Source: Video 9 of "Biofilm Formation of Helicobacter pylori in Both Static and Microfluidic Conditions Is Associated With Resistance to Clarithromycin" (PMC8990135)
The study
The authors compare clinical H. pylori strains with different resistance profiles to clarithromycin, metronidazole and levofloxacin, and examine their biofilm formation in static plates and microfluidic channels, matrix composition, autoaggregation and cell morphology.

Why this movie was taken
It belongs to a set of real-time autoaggregation recordings of six selected strains. From the text and file order, this one should be strain 2CML, a clinical isolate resistant to all three antibiotics; no label in the frames shown confirms this. A suspension (about 10^8 CFU/mL in BHI broth with 2% fetal calf serum) was placed in a microfluidic plate with the flow off, at 37°C in microaerophilic conditions. Bacteria were incubated with the non-toxic dye CellTrace CFSE (green) for about 10 min beforehand. Single panel, inverted fluorescence microscope, one picture per minute for 1 h (about 61 distinct frames). Scale not given.

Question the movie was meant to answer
Does the field coverage by bacteria of this strain, used as a measure of autoaggregation, change over one hour without flow, and if so, how?

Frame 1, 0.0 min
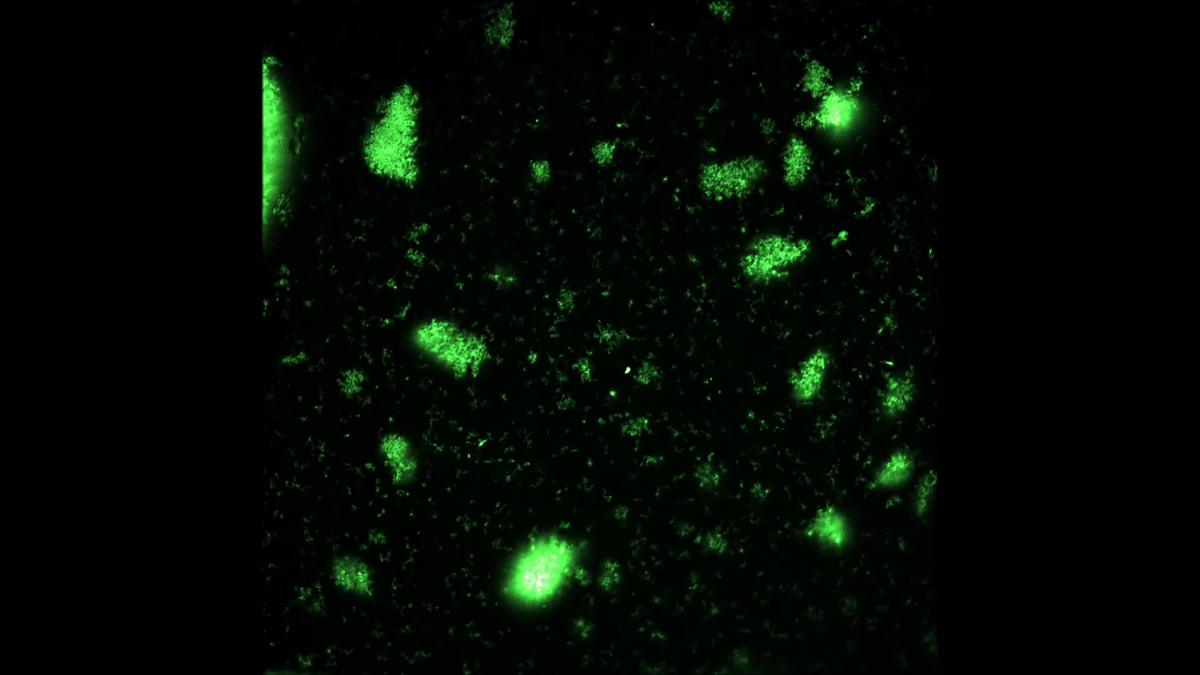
These are Helicobacter pylori, spiral Gram-negative bacteria that swim with polar flagella and can stick to one another. In other work, outer-membrane proteins, lipopolysaccharide, extracellular DNA and membrane vesicles have been implicated in this cohesion, which can seed biofilms that shelter cells from antibiotics. CFSE enters cells, is cleaved by esterases and binds covalently to proteins, so its signal marks the location of stained bacterial mass but does not identify the glue. With flow off, cells can meet by settling, diffusion or swimming, and no current shears them apart. H. pylori usually takes hours to double, so a change in coverage within one hour would mostly reflect cells arriving, joining or leaving rather than growth.

The population, probably strain 2CML, is already aggregated at the start. Bacteria are packed into dense islands, some granular and fairly flat, others so bright and blurred at the rim that they are probably many cells deep. Between them lie small loose clusters, short branching chains and scattered single cells or pairs, a potential supply for further clumping. The large clumps probably formed during culture, staining or loading. One frame cannot show whether they are still growing, and area coverage will undercount cells stacked in the thick ones.

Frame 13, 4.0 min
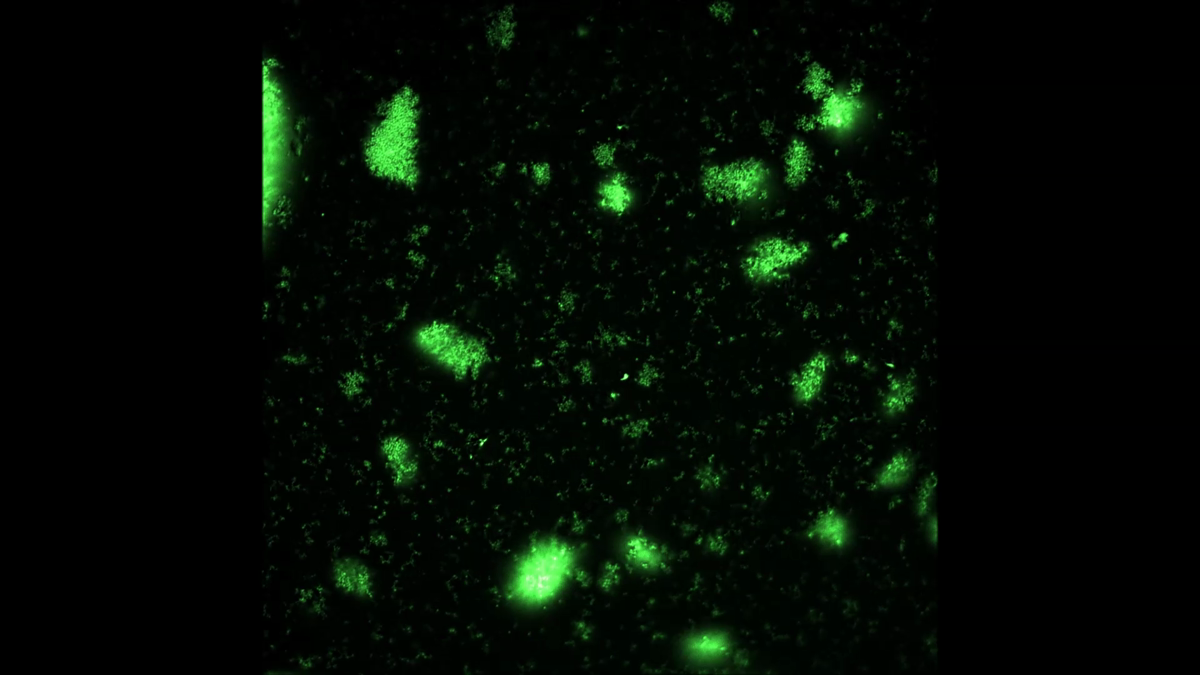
Whole aggregates are now joining the bacterial layer, ready-made. A compact clump lands beside a small cluster in the upper centre between 1.3 and 2 min, and by 4 min two more have appeared low in the field, one near the brightest island. Each arrives within about a minute, far too fast for division or one-by-one recruitment of neighbours, and the loose cells around them are not visibly depleted. The bacteria probably stuck together in the suspension above and sank, since clumps settle faster than single cells; residual sideways drift could also deliver them. Settling fits the newest clumps' blurred outlines and the way a hazy small cluster left of centre has since resolved into grains.

The oblong island at upper right gains a bright, blurred mass at one end, probably another clump landing on or beside it. Most older islands keep their shape and place, suggesting stable cohesion. Coverage is therefore rising mainly by delivery, which need not mean new cell-to-cell bonds.

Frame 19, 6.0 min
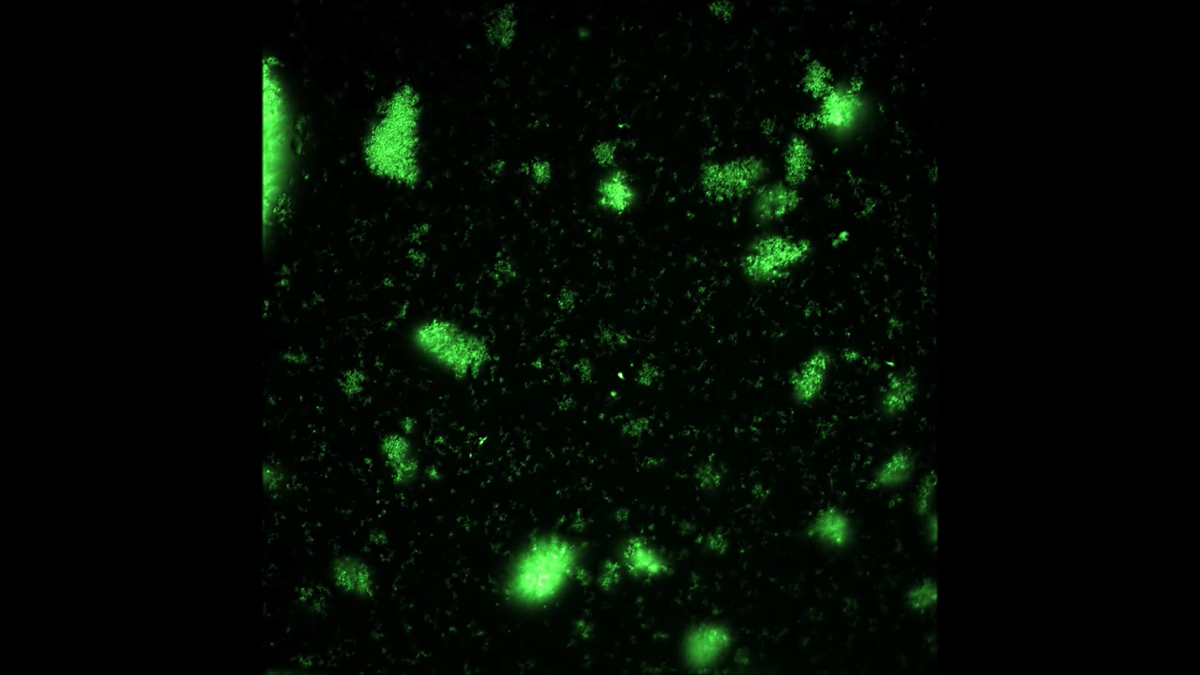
Clumps of bacteria are still being delivered, and one shows that contact need not mean bonding. The blurred mass over one end of the oblong island has left it by 5 min, and a similar clump now lies just beyond that end, in the gap between three islands, where it stays through 6 min. It was probably still suspended above the island at 4 min and drifted as it sank, so it had not joined it. The island behind it looks dimmer at that end but keeps its granular outline, so little or no material was exchanged.

The two newest clumps low in the field change shape within a minute without scattering; the lowest goes from elongated to rounder. They are probably tumbling or settling as cohesive bodies. Smaller clumps appear beside the lower-left island, and others at both side edges, by 6 min. The older islands and loose cells barely change, so delivery still outweighs local recruitment.

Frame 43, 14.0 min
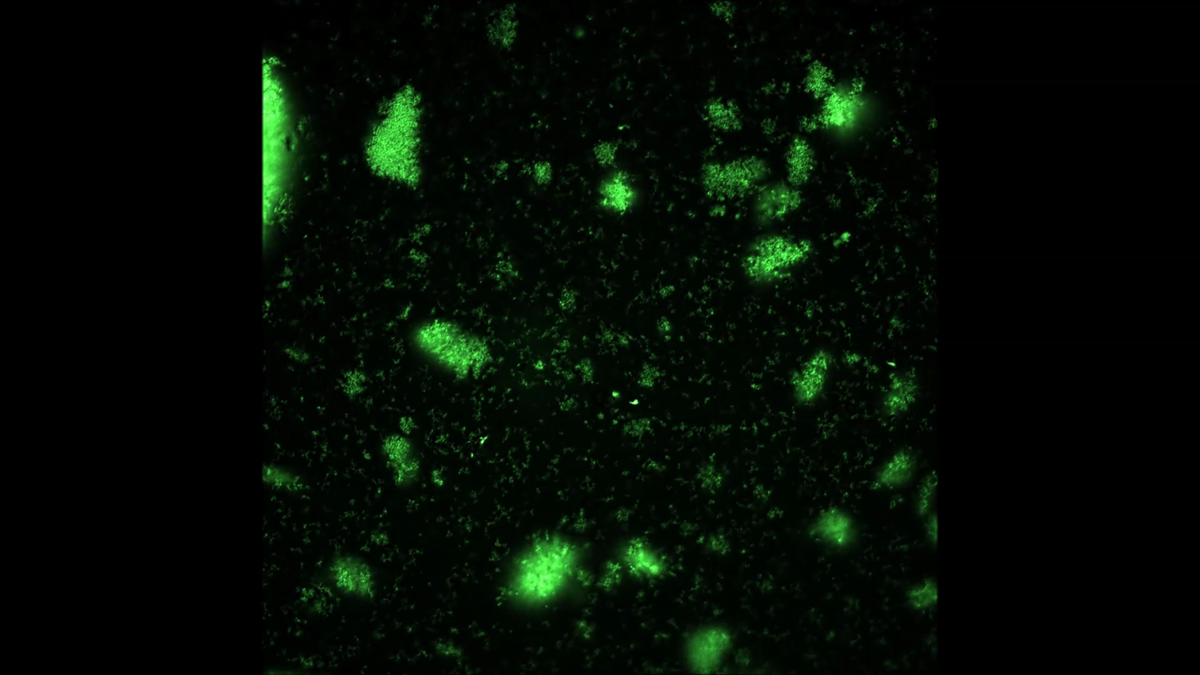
Settling now has its clearest evidence, because one bacterial clump can be followed all the way down. Above the oblong island at upper right it is a faint haze at 7.3 min, a compact, branched body at 8.7 min and a broader, dimmer granular patch by 10 min, which then holds its place and shape through 14 min. Its cells probably slumped or toppled onto the surface on landing: held tightly enough not to scatter, but loosely enough to rearrange. The spreading adds covered area without adding cells, so coverage here partly reports flattening.

Smaller clusters arrive the same way, one just below that island and others in mid-field, and more scattered cells seem to lie between the islands by 14 min. Delivery continues, but these arrivals are mostly smaller, perhaps because the heaviest clumps sank first.

The established islands barely change, and the clump that came down in the gap between three of them has not visibly fused with any. Aggregates thus persist as neighbours, with little sign of active recruitment.

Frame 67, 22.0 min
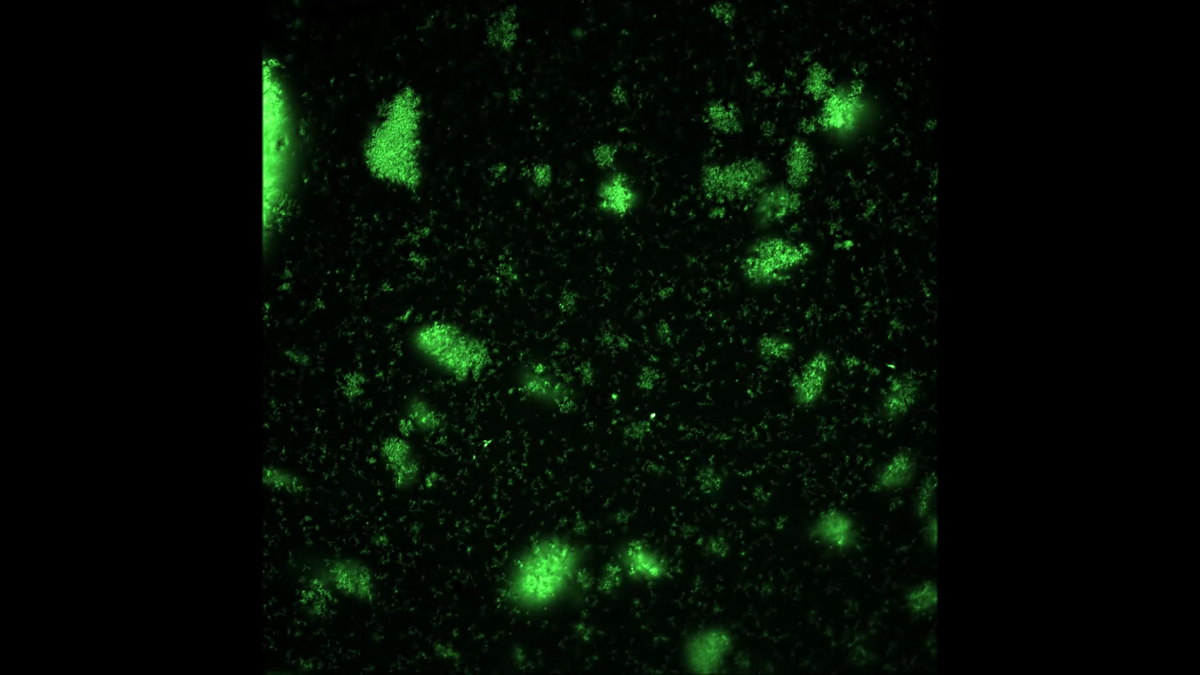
Bacterial clumps are still sinking onto the layer about as often as in the previous interval, so the suspension above still holds ready-made aggregates. One lands just beyond the lower end of the oblong left-centre island by 15.3 min, covering about as much ground as the first clump that landed at 2 min. Another comes down by 18 min next to the small cluster capping the island below it, and a third settles above the elongated island at mid-right. A faint haze appears near the first two landing sites beforehand, as expected for clumps still above focus.

Once down, all three hold position through 22 min and their neighbours do not shift toward them. The second now almost bridges the small cluster and its island, but proximity does not show that they have bonded.

Scattered cells and tiny clusters between the islands become about a sixth more numerous, probably from slower settling of single cells, while the large islands keep their outlines. One very bright body creeps past stationary neighbours, so it is at most loosely attached. Coverage is rising through delivery, with little visible merging.

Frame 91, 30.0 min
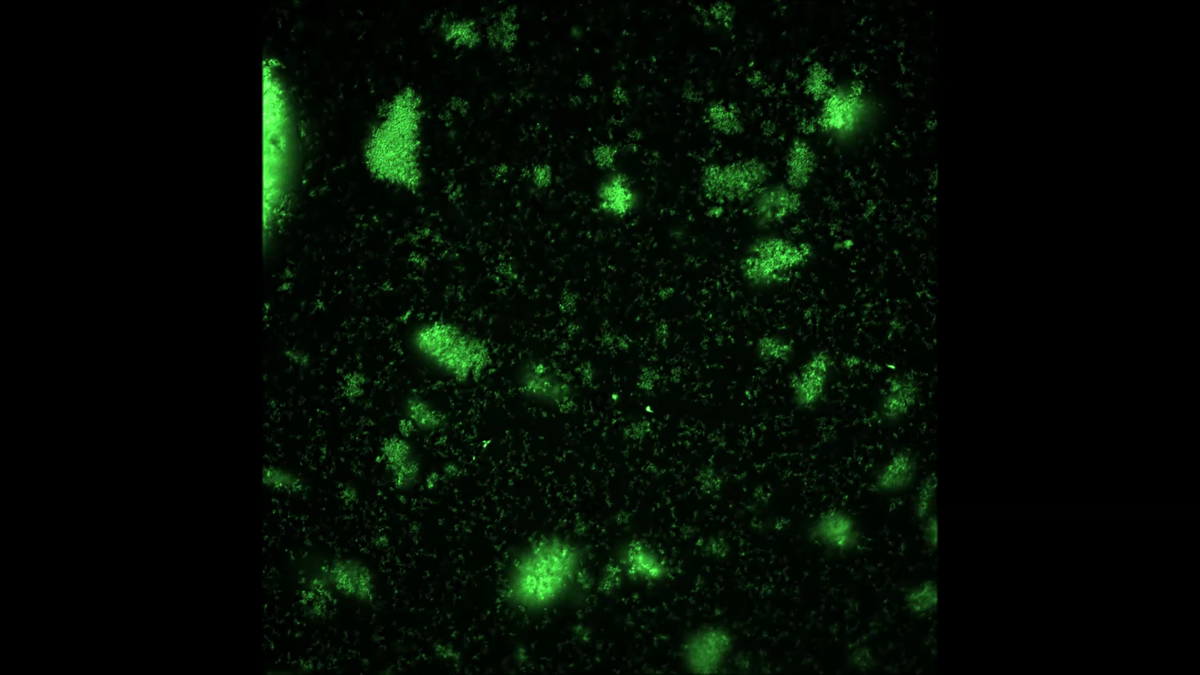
The bacterial layer is now gaining many single cells and small clusters, along with one sizeable clump. That clump appears between 24.7 and 26 min beside the loose cluster at the top left and stays next to it through 30 min without visibly fusing. It arrives whole, so its cells had stuck together elsewhere, probably in the suspension above.

Scattered cells and tiny clusters are denser between the islands, including beside the large wedge-shaped island at upper left and near the small lower-left islands. Small, slow-sinking particles would be expected to arrive late, although some tiny clusters could have formed locally from cells meeting on the surface.

The blurred clump that landed above the lower-left island has become more compact and granular, as if its cells are settling into place. The large islands neither spread nor shed visible pieces, so their cohesion holds. The very bright body shifts only slightly and irregularly, which fits loose attachment better than steady creeping. Coverage still rises, but without clear growth of established aggregates.

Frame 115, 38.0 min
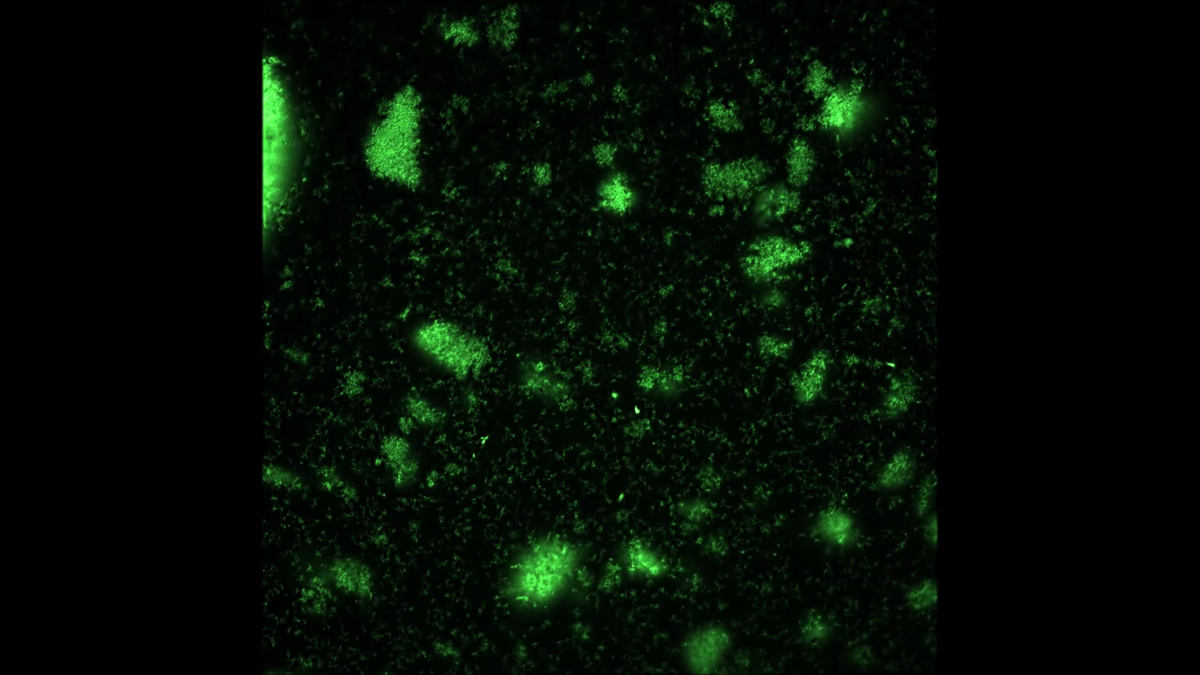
Bacterial clumps are still sinking onto the layer. Between 32.7 and 34 min, a clump comes down on or beside a loose cluster in mid-field, enlarging that patch in a single step. It then stays put, sharply granular on one side and blurred on the other, so part of it probably still stands above the surface. This enlarges the patch by delivery, though whether the two groups have bonded cannot be told.

Another hazy clump appears by 35.3 min above the low central islands and shifts slightly sideways through 38 min, as if not yet anchored. Smaller ones arrive just below the lowest of the upper-right islands at about 32 min, near the left edge by 36 min and, by 37-38 min, close to the bottom edge, to the right of the lowest island.

The very bright body moves toward its stationary neighbour until 34 min, then partly back, so it is loosely attached or still wandering. Large islands keep their outlines, so coverage still rises patchily through arrivals.

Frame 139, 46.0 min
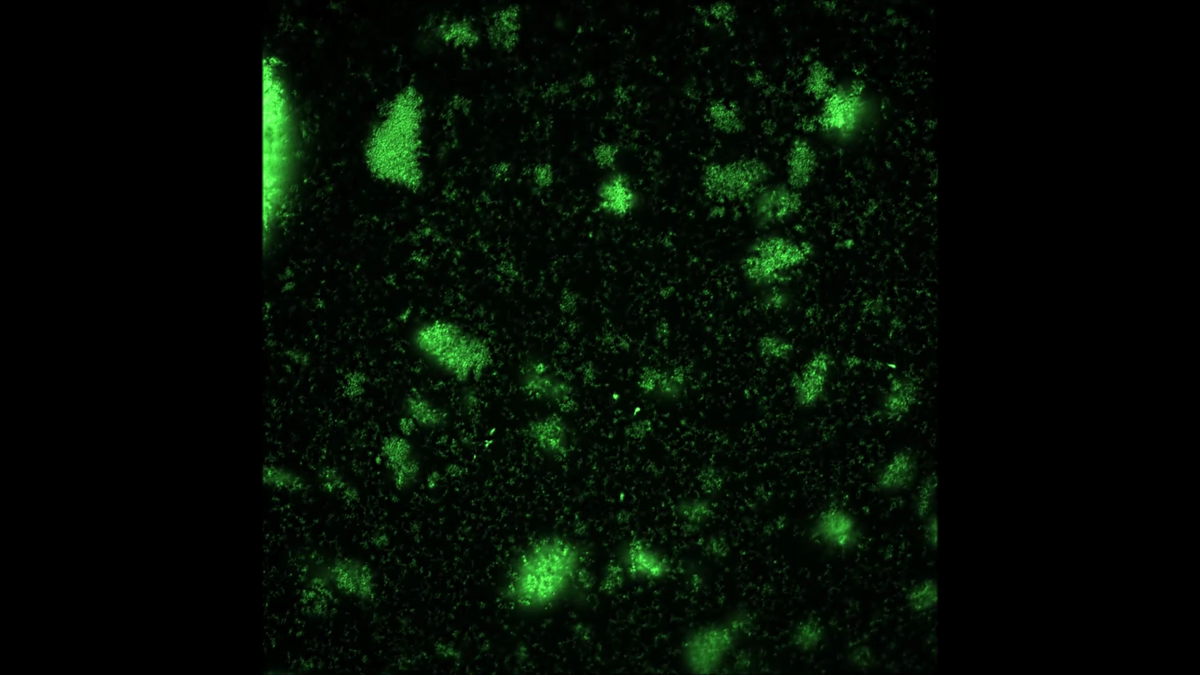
Sedimentation is still feeding the bacterial layer, now with about one medium-sized clump in this interval. It comes down between 39.3 and 40.7 min just below the loose left-of-centre cluster, blurred at first, then granular by 42 min as its cells reach the surface. It keeps its place through 46 min, separated from the cluster above by a narrow gap, so the two remain neighbours rather than merging. By 46 min a faint haze also lies against the lowest island, probably another clump still above the surface.

At a much smaller scale, a hazy speck beside a bright branched body at 43.3 min sharpens into a short bright particle by 44.7 min and stays there. This could be a cell or tiny cluster attaching, or simply landing close by.

The very bright body mostly turns in place, as expected if it is tethered at one point. The hazy clump above the low central islands now holds position. Large islands keep their outlines, so coverage rises slightly, through delivery.

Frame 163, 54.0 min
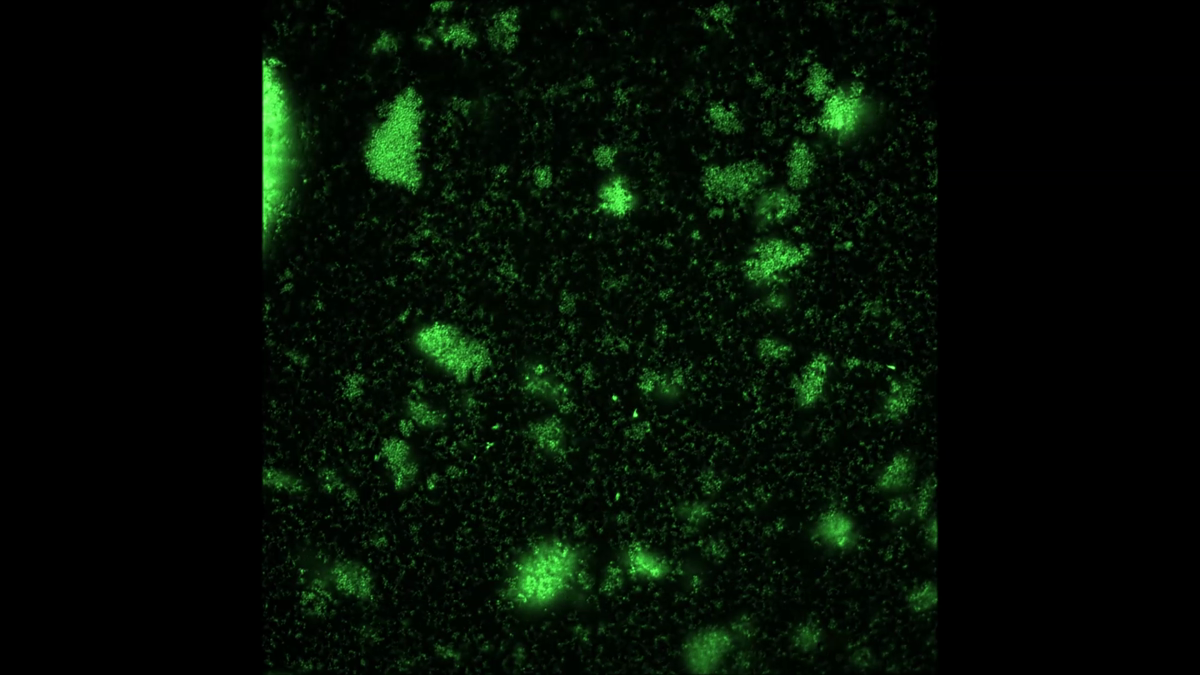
Whole-clump arrivals are now rare, but single cells and tiny clusters keep accumulating across most of the bacterial layer, about as fast as in the previous two intervals. This fine rain gives most of the coverage gain now, although a slightly brighter image exaggerates it. The few new clumps come down near the upper left. A small cluster appears at the top edge, just above the loose group there, by about 50 min, while a haze on that group's other flank sharpens into a small granular body. A compact clump then lands between that group and the wedge-shaped island between 52.7 and 54 min. It arrives whole, so even near the hour the suspension above probably still holds preformed aggregates. The haze beside the lowest island has resolved into a granular patch, which supports my reading of it as a clump still settling at 46 min.

The short bright particle beside the branched body moves slightly away and turns, opening a gap by 50 min. It had therefore probably landed nearby or attached only weakly. The very bright body keeps pivoting near one spot, consistent with tethering.

Large islands and mid-field clusters hold their outlines, and neighbouring groups do not draw together, so coverage still rises without visible recruitment by established aggregates.

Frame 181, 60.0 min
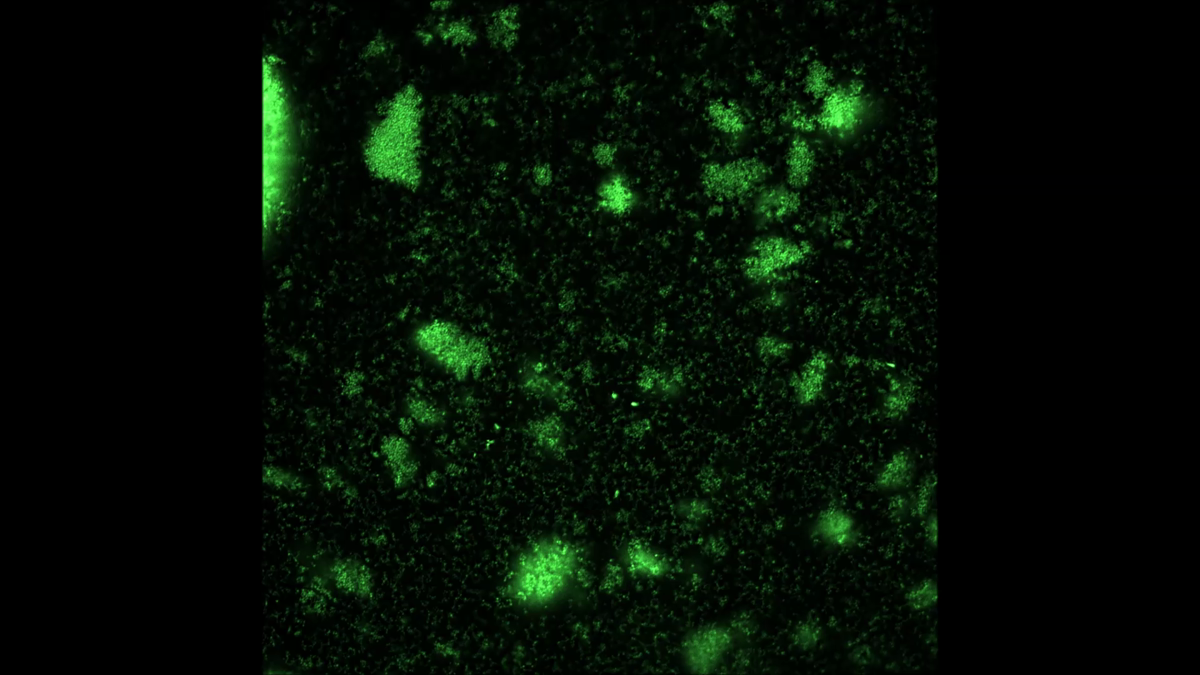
Sedimentation of preformed clumps continues to the end of the hour, now at upper right, while the fine layer of scattered bacteria levels off or thickens only a little. Between 57 and 58 min a small cluster appears beside the brightest island there and sharpens by 59 min. The small patch to its left brightens abruptly and widens slightly at 59 min and stays so, probably because another clump has landed on it.

The compact clump that landed above the wedge-shaped island by 54 min is now looser and dimmer but covers no more ground, so it has relaxed slightly without spreading. The mid-field patch still has its hazy half, so some of its cells have probably stood above the surface for about 26 min: a landed clump need not flatten fully. The very bright body has turned again and stays near one spot, consistent with tethering.

Over the hour, the area covered by bacteria roughly doubles, mainly through settling of clumps and of single cells or tiny clusters. The large islands stay cohesive but do not visibly recruit neighbours, so coverage here reports mostly delivery of cells and of aggregates formed earlier, rather than new autoaggregation.

